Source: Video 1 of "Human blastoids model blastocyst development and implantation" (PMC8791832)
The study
The authors aggregate naive human pluripotent stem cells in non-adherent hydrogel microwells and culture them in a chemically defined medium (PALLY: an ERK inhibitor, a TGF-beta receptor inhibitor, the Hippo pathway inhibitor LPA, the cytokine LIF and a ROCK inhibitor), to test whether they can serve as a model of the early human embryo.

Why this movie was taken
It is part of the basic description of the culture. Many microwells, each 200 µm across, are filmed live in transmitted light, one field, no separate panels. The same samples are then fixed, immunostained and imaged by fluorescence. The stains are GATA3, a trophectoderm marker, and OCT4, an epiblast marker; elsewhere in the paper GATA3 is shown in cyan and OCT4 in yellow, and the last frame has these two colours. The standard protocol lasts 96 h, with PALLY replaced at 48 h by medium with only LPA and the ROCK inhibitor. The cell line, frame interval and exact time span of the movie are not stated, and no clock or scale bar is visible in the first and last frames.

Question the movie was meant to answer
How do the aggregates change in shape and size over the culture, how similar are they from well to well, and where are the GATA3 and OCT4 cells at the end?

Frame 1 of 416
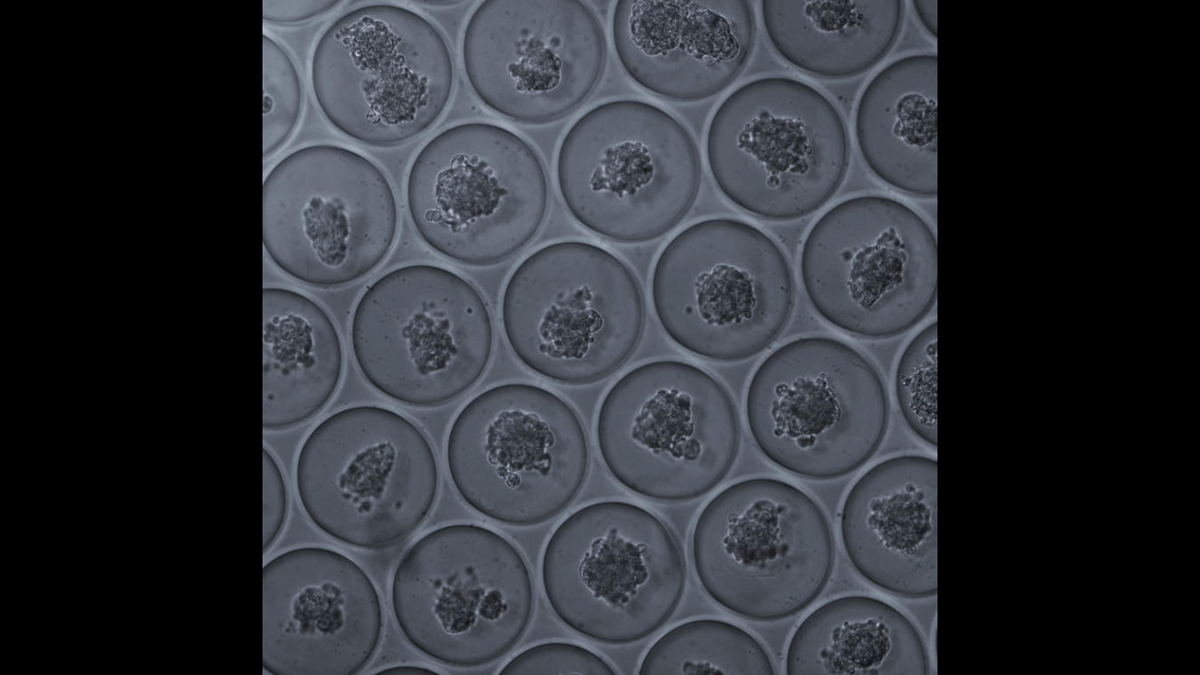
Naive human pluripotent stem cells, which resemble the epiblast before implantation, have gathered into clumps in these microwells. The non-adherent hydrogel gives them nothing to grip, so they can hold only to one another. In the embryo, the outer cells polarise and switch off Hippo signalling, which lets YAP enter the nucleus and promote GATA3 and trophectoderm fate; inner cells keep Hippo active and OCT4 on. The trophectoderm then seals with tight junctions and pumps ions inward, and water follows to open the blastocyst cavity. PALLY pushes toward that program: blocking ERK and TGF-beta/Nodal loosens the hold of pluripotency, LPA favours YAP activity, LIF supports the naive cells, and ROCK inhibition helps dissociated cells survive. The experiment asks whether the cells can organise themselves this way, and how reliably.

At this point the cells have adhered but not compacted. Most clumps are solid, roughly 70–110 µm across judged against the 200 µm wells, with knobbly edges where single round cells still bulge out or hang loosely. No smooth outer epithelium or fluid-filled cavity is visible. Starting cell number evidently varies: clump size differs between wells, and a few hold two joined masses. Transmitted light cannot reveal fate, so GATA3 and OCT4 status is unknown here.

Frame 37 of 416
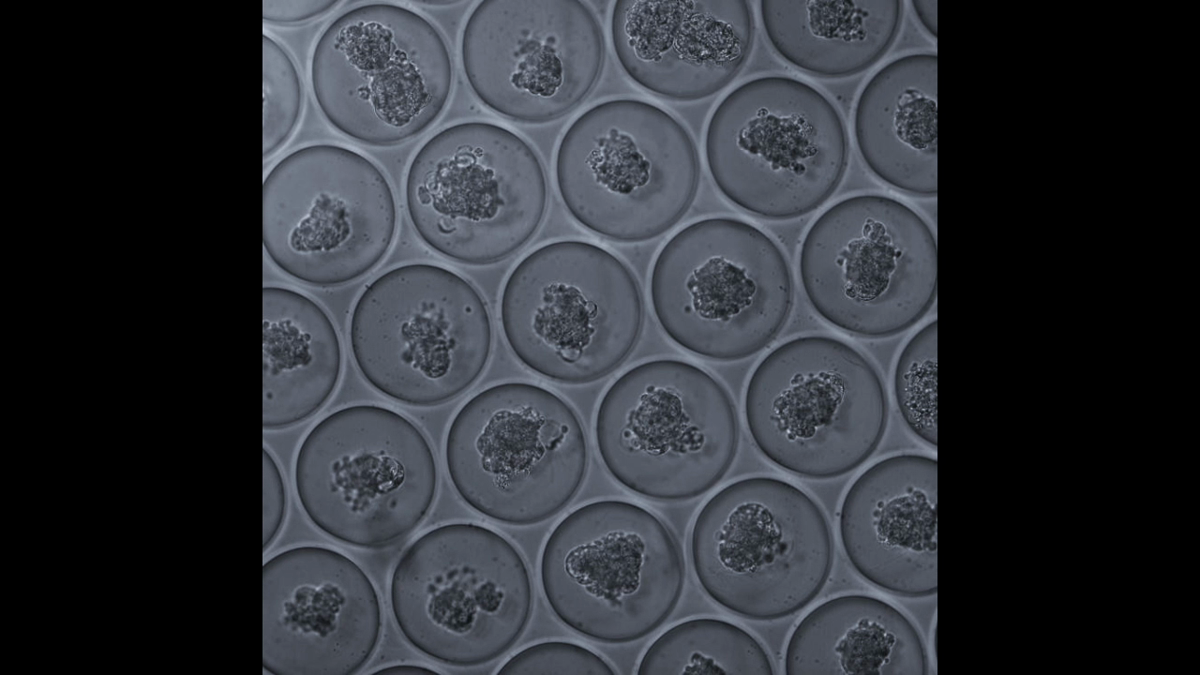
The aggregates are still adhering and rearranging, and the first hints of fluid handling appear at their surfaces. In several wells a clear, thin-walled bulge, about the size of one or a few cells, has formed at the rim while the rest of the clump stays dense. In at least one aggregate such a bulge swelled and then shrank. These are possibly small fluid pockets under stretched outer cells, whose seals do not yet hold. Swollen or dying cells could look the same, and large contractile blebs are less likely because ROCK is inhibited.

Growth is modest: one compact central aggregate widens from about 85 to 95 µm, by division, loosening or flattening, which this view cannot separate. Rounded cells still stud most edges, so no aggregate has a continuous smooth epithelium, and none has one dominant cavity. The joined masses keep their waist, so fusion into one sphere is slow. Wells differ in when and whether bulges appear.

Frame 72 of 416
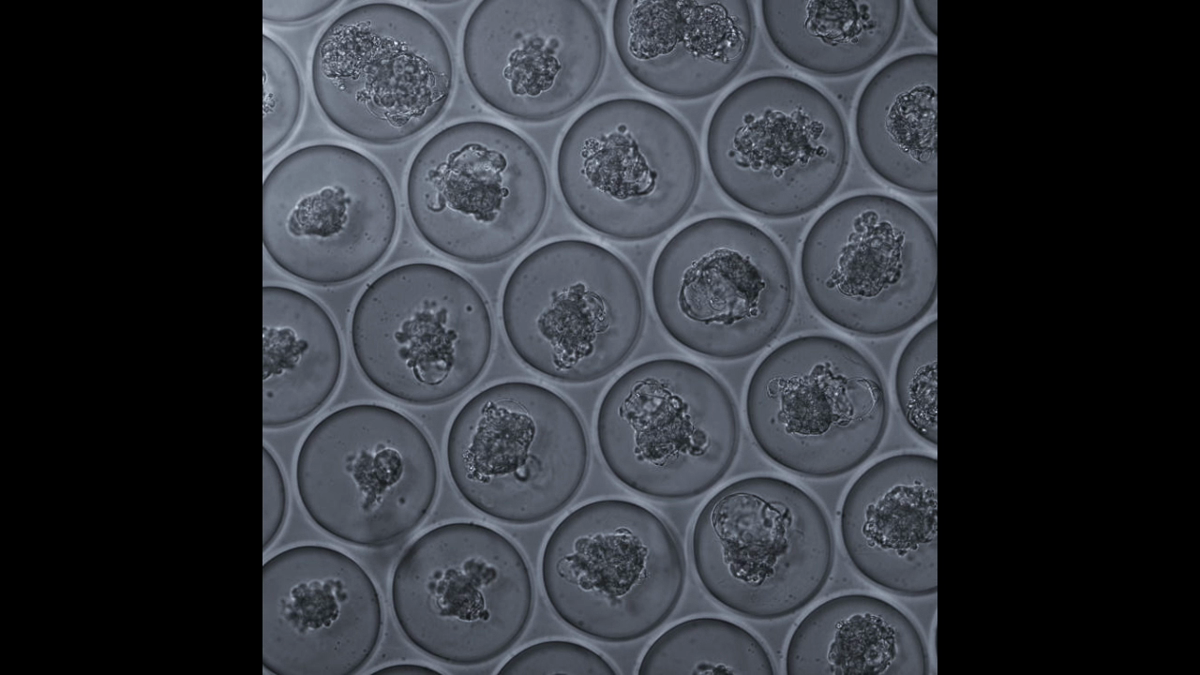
The first aggregates are now cavitating: fluid is collecting faster than it leaks away, inside a wall that can hold it. In the well right of centre, a pale pocket opened just under one rim soon after the last note, then enlarged steadily, pushing the dense cells to the opposite side. That aggregate grew from about 95 to 110–120 µm across, so much of the gain is probably fluid rather than division. A second aggregate, toward the lower right, followed slightly later. Its thin wall suggests flattened outer cells sealed by tight junctions and pumping ions, as in trophectoderm, though fate is still unseen here.

These cavities strengthen the fluid-pocket reading of the earlier bulges. Elsewhere the seal seems weaker: one thin-walled bulge repeatedly changes shape outside its clump, and a small aggregate's bulge swelled, then shrank. Most aggregates remain solid and knobbly, so wells differ in when cavitation starts. The paired mass at the upper left has spread and become less knobbly, but its two halves are still separate lobes, so contact alone has not yet fused them.

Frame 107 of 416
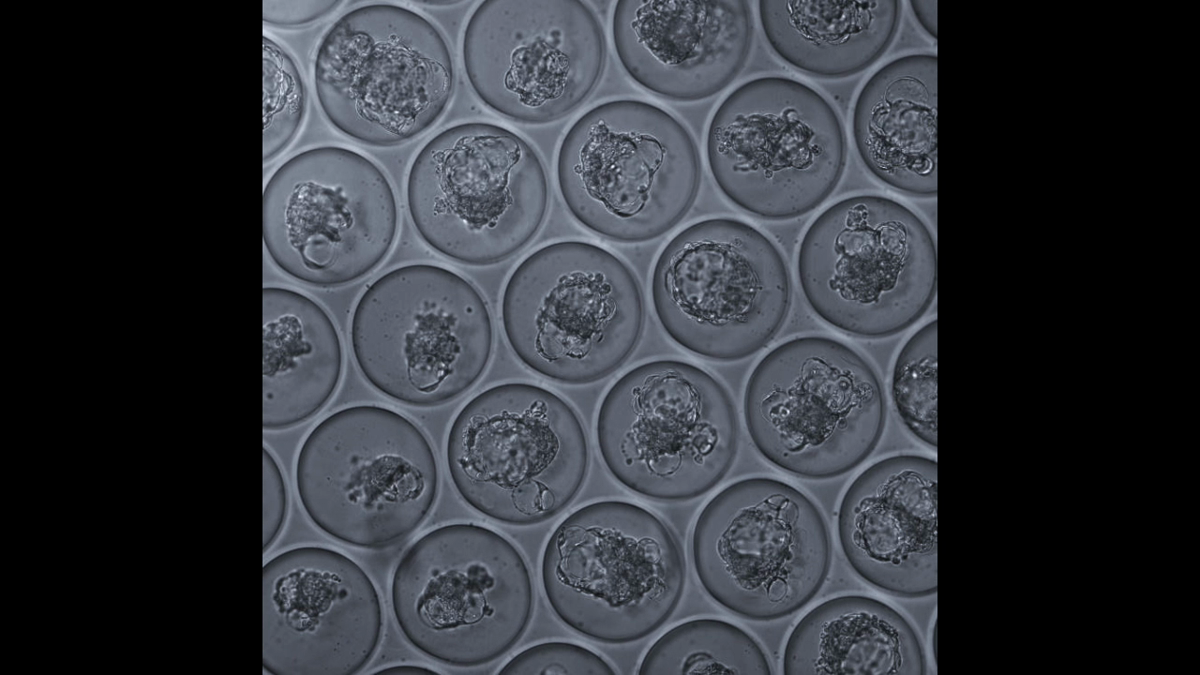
Cavitation is spreading through the culture: well over half of the aggregates now hold at least one pale pocket, so the ability to seal and pump is common, though its timing varies. The right-of-centre aggregate has rounded into a continuous wall about 120–135 µm across. Before midway its single clear cavity gave way to many small pale patches with no loss of width, so either the dense cells turned to face the viewer or the lumen broke up. Others have started: the aggregate below and left of centre opened a large cavity, and one at the lower right edge went from solid to two pale compartments. Several aggregates hold multiple pockets, probably because separate patches seal independently before their lumens join.

The walls can still fail. The lower-right cavity swelled, then shrank over the last few images to a smaller remnant, and the large external bulge above it collapsed earlier, leaving smaller pockets. Leaking or rupturing junctions would explain both; human blastocysts in culture also collapse, and usually re-expand (PMC10546075). Small clumps mostly lag, perhaps having too few cells to enclose a lumen.

The upper-left pair still has two lobes, with only a thin pale margin along the larger one.

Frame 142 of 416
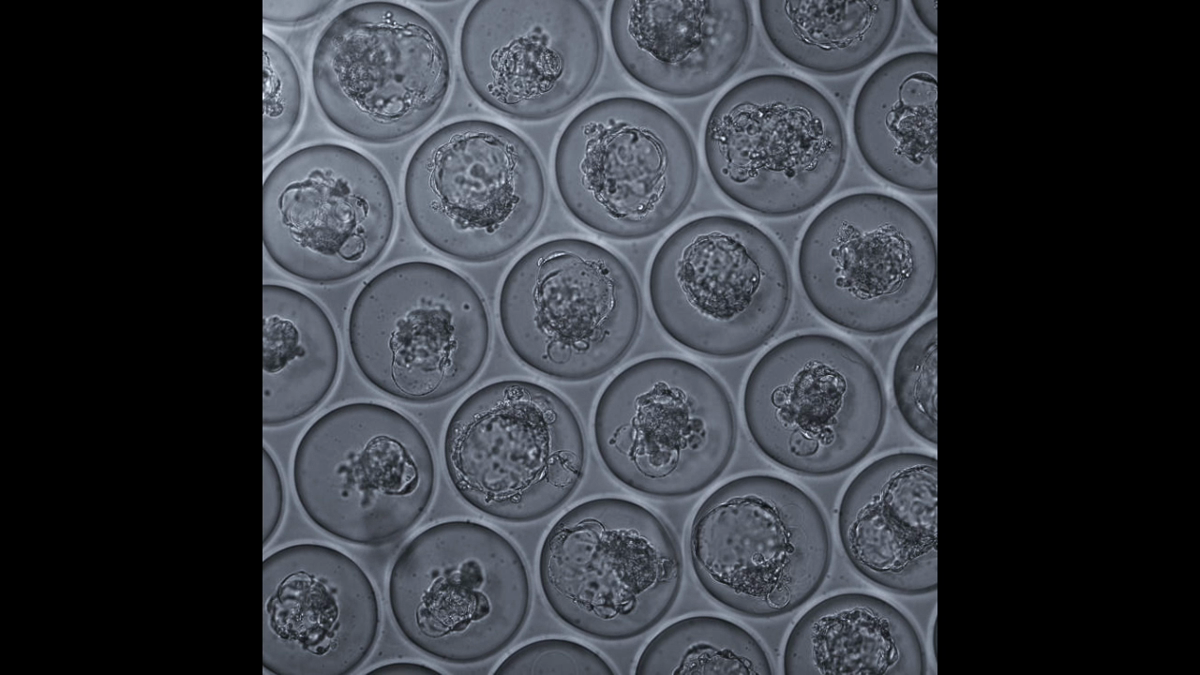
Several aggregates are now resolving their pockets into one dominant cavity. In the upper-left-of-centre well, an irregular, folded cavity became a single round one by midway and then held, inside a continuous wall with dense cells gathered at one pole. Pockets probably merged as the partitions between them opened; in mouse embryos, small lumens also drain into a larger one (PMC8445475). The lower-right aggregate re-expanded from its shrunken remnant to a cavity filling most of its roughly 140 µm width, again with dense cells on one side. The upper-left pair finally lost its waist and became one body, and a cavity opened beside its dense cells during the same period. These resemble blastocyst polarity, but the dense pole could be epiblast-like cells or simply cells left out of the epithelium.

Holding pressure remains the weak step. The early leader right of centre swelled to roughly 150 µm, then shrank over several images to about 115–120 µm and looks dense again, suggesting a leak more than a sudden rupture. Its neighbours below and to the right also lost large pockets. The aggregate at the lower right edge keeps two compartments, and small clumps still lag.

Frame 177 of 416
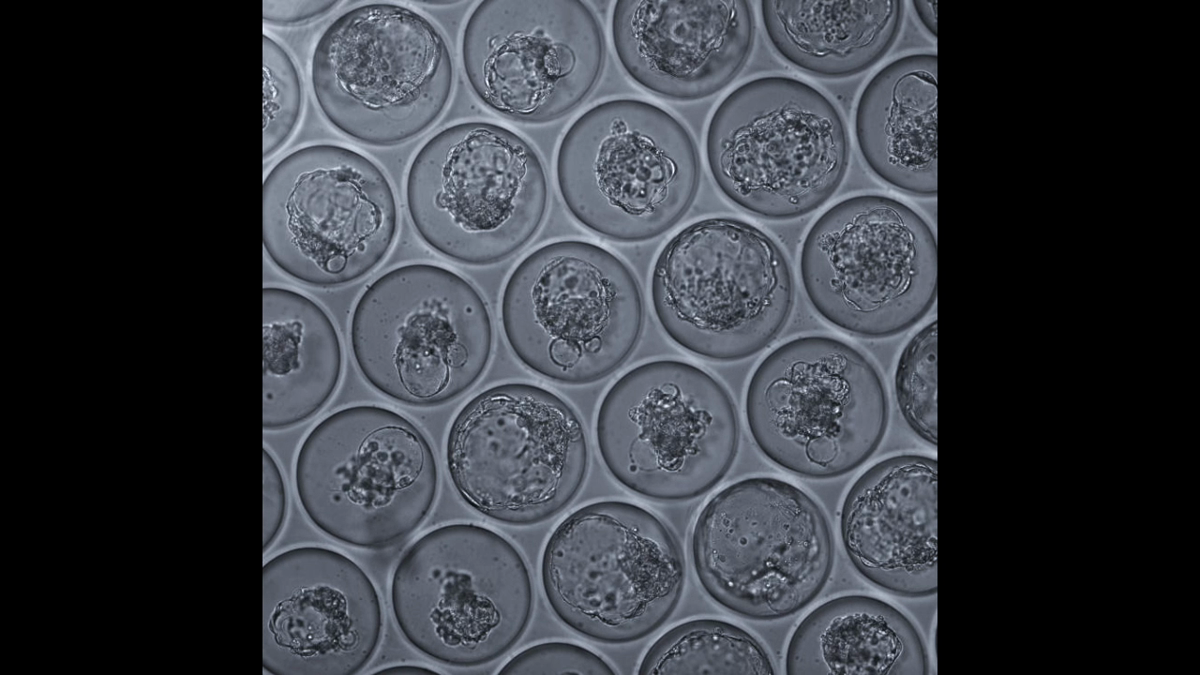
The epithelia are pumping against leaks that prove reversible. The early leader right of centre, dense after its collapse, refilled steadily from about 115–120 to 165–170 µm, so its wall evidently resealed and resumed transport rather than failing for good. The lower-right aggregate swelled from about 145 to 165–170 µm; its wall thinned, leaving a small cluster of dense cells near one edge. Stretching and flattening of the wall cells probably supplied most of this area, though division may contribute. The newly fused upper-left mass also expanded its cavity until it nearly filled its well, before shrinking slightly at the end.

Compartments also continue to join. At the lower right edge, the partition opened in the first half and one main cavity remained; the lower-centre aggregate cleared its pockets late, with dense cells at one pole.

Cycling is not synchronised: an aggregate above centre collapsed midway into several small pockets, and the upper-left-of-centre cavity expanded, then partly deflated. Knobbly clumps still mostly bear separate bulges, although one small clump at the lower left inflated a large thin-walled vesicle. Fates remain unseen.

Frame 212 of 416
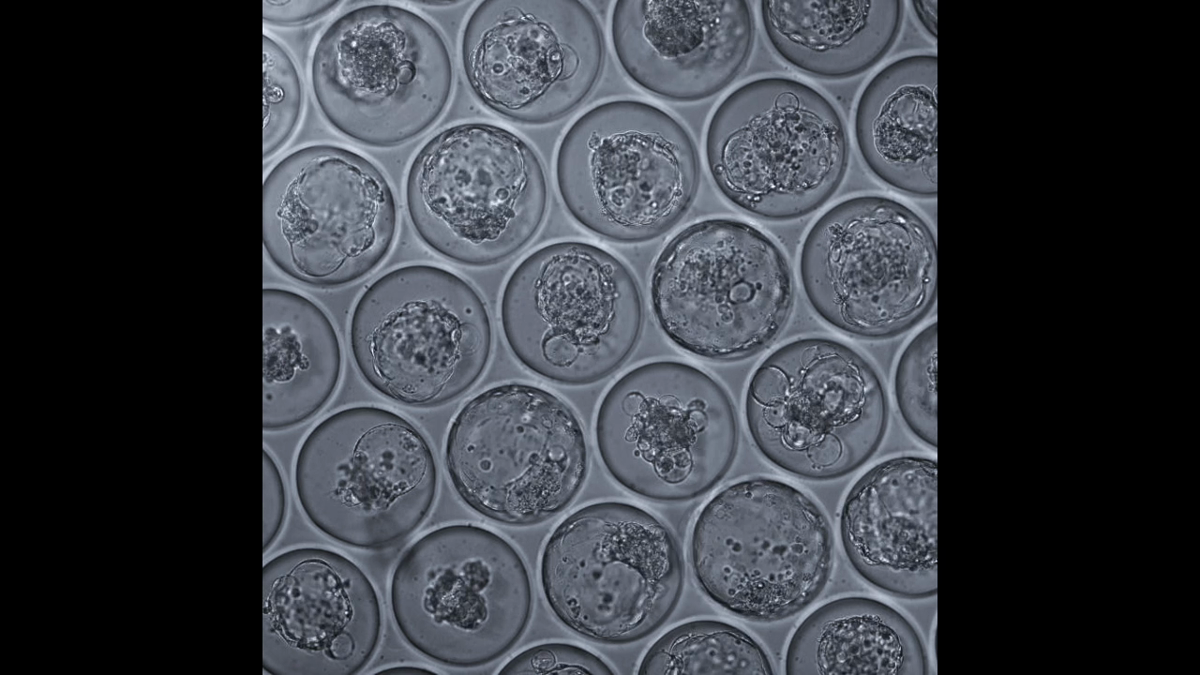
Pumping now outruns leakage in the leading aggregates, so their epithelia expand to the limit of the wells. The early leader right of centre grew from about 165–170 to 195 µm, mostly midway, and then held that size. The lower-right aggregate and the one left of and below centre also filled their wells, and the latter's dense cells, earlier spread along one side, now form a compact cluster. In the lower-centre aggregate the inner mass likewise gathered into a smooth-edged clump, probably through cohesion between cells that stayed outside the stretched wall. This looks like an inner cell mass, but OCT4 is still unseen. From here the well itself may limit size and flatten the wall.

Volume loss continues elsewhere, at different speeds: the upper-left aggregate deflated gradually from about 160 to 100 µm and became dense, suggesting a slow leak, while one at the top edge dropped within a few images.

Late starters are catching up. A knobbly clump left of centre replaced its separate bulge with a rounded, nearly continuous wall, and the knobbly clump above the lower-right aggregate inflated several unmerged compartments. One small clump near the bottom instead lost its early pale pockets and stayed dense for most of the interval.

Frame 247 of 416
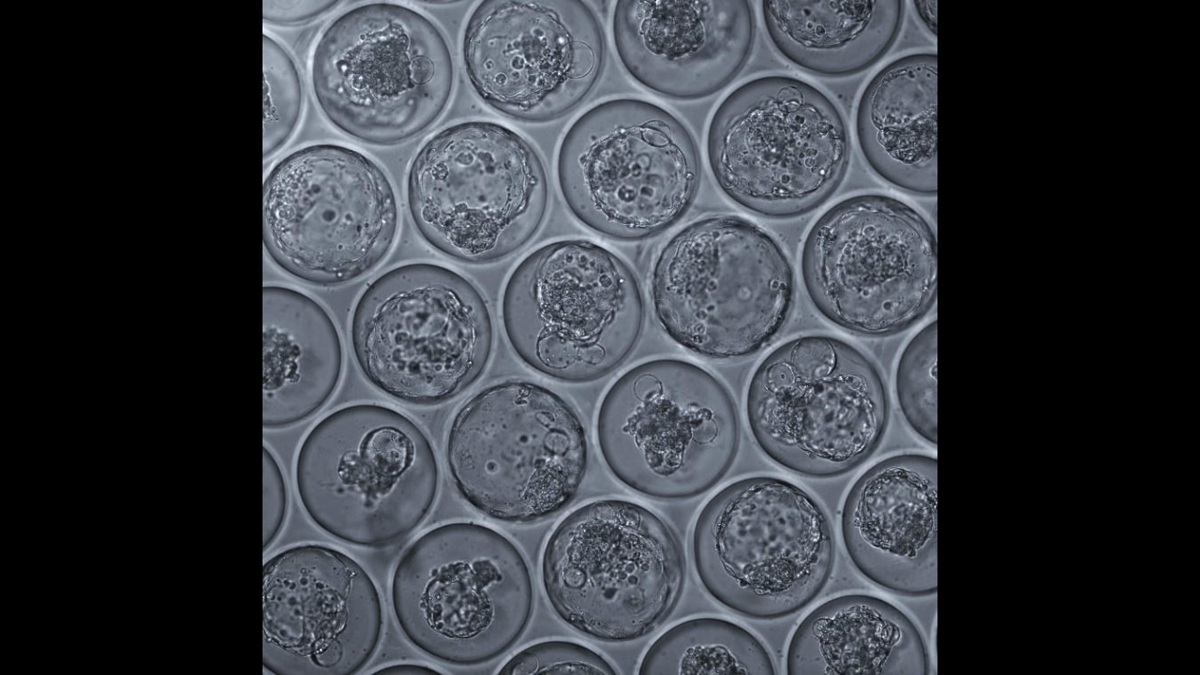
Even a fully expanded epithelium can still lose its seal. The lower-right aggregate filled its well for the first half of the interval, then fell from about 195 to 145 µm between two successive images. Its wall recoiled into a thicker, beaded ring, supporting the idea that stretching supplied much of its area. Its cavity and compact cell cluster survived and it has refilled to about 155 µm, so this was probably a partial leak rather than disintegration. Its right-hand neighbour shrank more gradually, to about 125 µm, and the upper-left aggregate stays dense, showing that recovery is not always prompt.

Meanwhile, two other leaders held at full size, and the left-edge aggregate cleared its partition and filled its well with one cavity. The upper-left-of-centre aggregate kept its dense cells as a clump protruding at one pole.

Late starters keep organising: the multi-compartment clump at the right now has one main walled cavity plus external bulges, and the small clump near the bottom that had lost its pockets reopened pale space. The lower-left vesicle collapsed, also between two images, then reinflated smaller and thicker-walled.

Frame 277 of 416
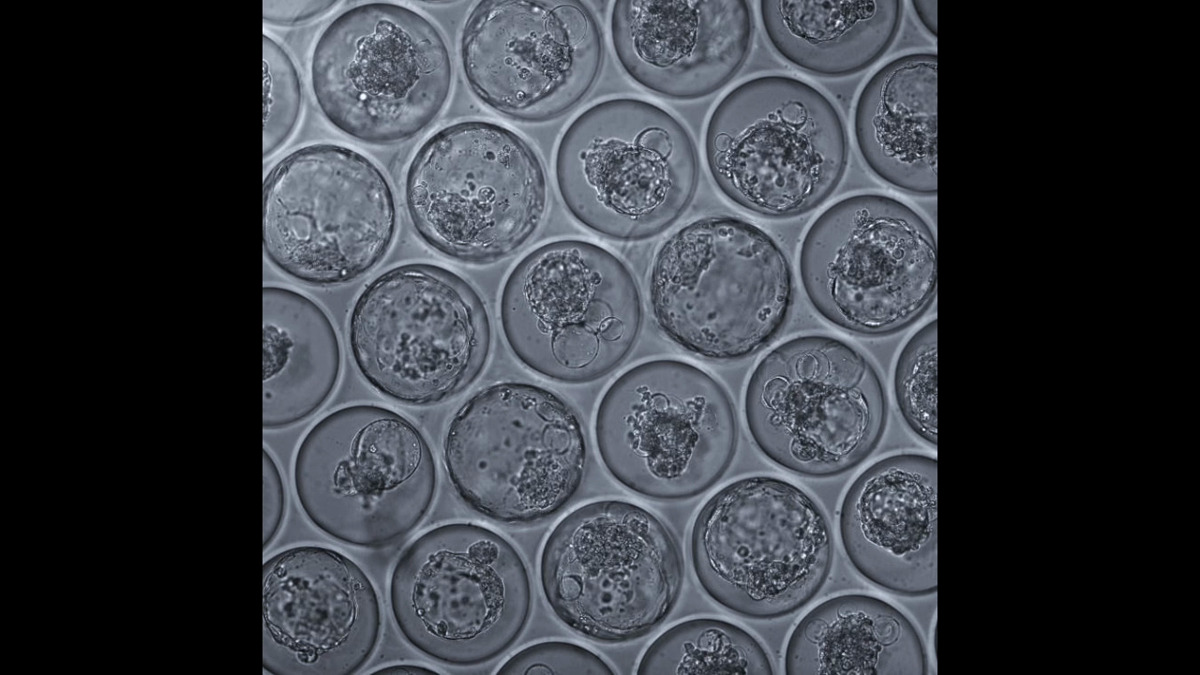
Filling is slow and failure often sudden, as expected if steady ion transport draws water in until a junction gives way. The right-hand aggregate beside the early leader filled its well through the first third of the interval, then dropped between two images to about 135–140 µm and only slightly refilled. Its dense inner cluster stayed together inside the recoiled wall, so its cohesion does not depend on cavity pressure. The aggregate above it swelled until it nearly filled its well, then collapsed just as fast, late, to a dense mass of about 135–140 µm. Slower losses also occur: the aggregate above centre shrank over many images, which fits a small leak better than a rupture.

Repair continues too: the lower-right aggregate refilled from about 155 to 170 µm, supporting a partial leak. The early leader held full size while its dense cells drew into a tighter group at one pole. Left of centre and upper left of centre, two more aggregates expanded to near well size.

The small clump near the bottom now has a walled cavity about 130 µm across, so losing its first pockets did not prevent later cavitation. The central aggregate lost its main cavity while its external bulges enlarged.

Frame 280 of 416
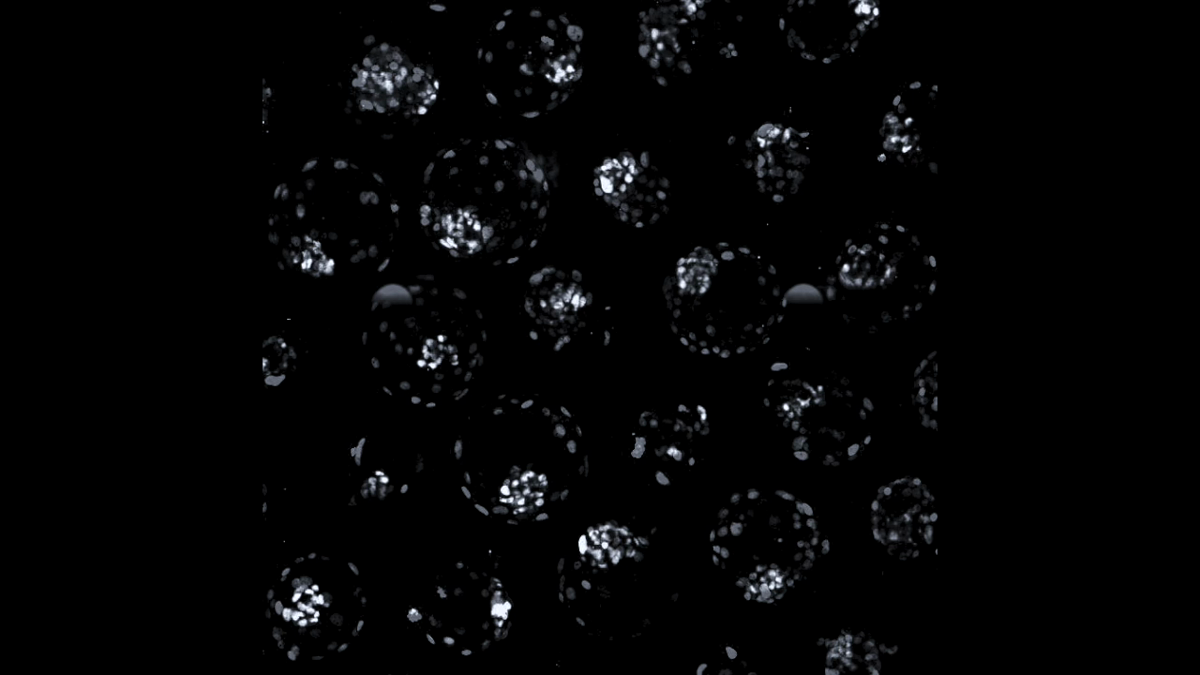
The living phase has ended; the last live image is simply held, so nothing can be said about change just before fixation. A nuclear fluorescence signal now reveals how the cells are arranged. The stain is not identified. Because it marks both wall and inner cells, it is probably a DNA counterstain, so brighter inner nuclei may just be smaller and more compact; GATA3 and OCT4 remain unassigned.

Around each large cavity, sparse nuclei, flattened where seen edge-on, trace a thin epithelium, supporting stretching as a major source of wall area. At one side, tightly packed nuclei form a single compact cluster, matching the dense pole seen live. Several collapsed or small aggregates keep a similar bright group beside dimmer nuclei, so losing the cavity need not erase this organisation.

Exceptions persist: the lower-right-of-centre clump has scattered, uneven nuclei, and one at the lower right edge lacks an obvious cluster. External vesicles contain few nuclei, suggesting very few cells enclose them. The early leader's wall now spans about 165–180 µm, possibly from shrinkage during fixation or the optical plane sampled.

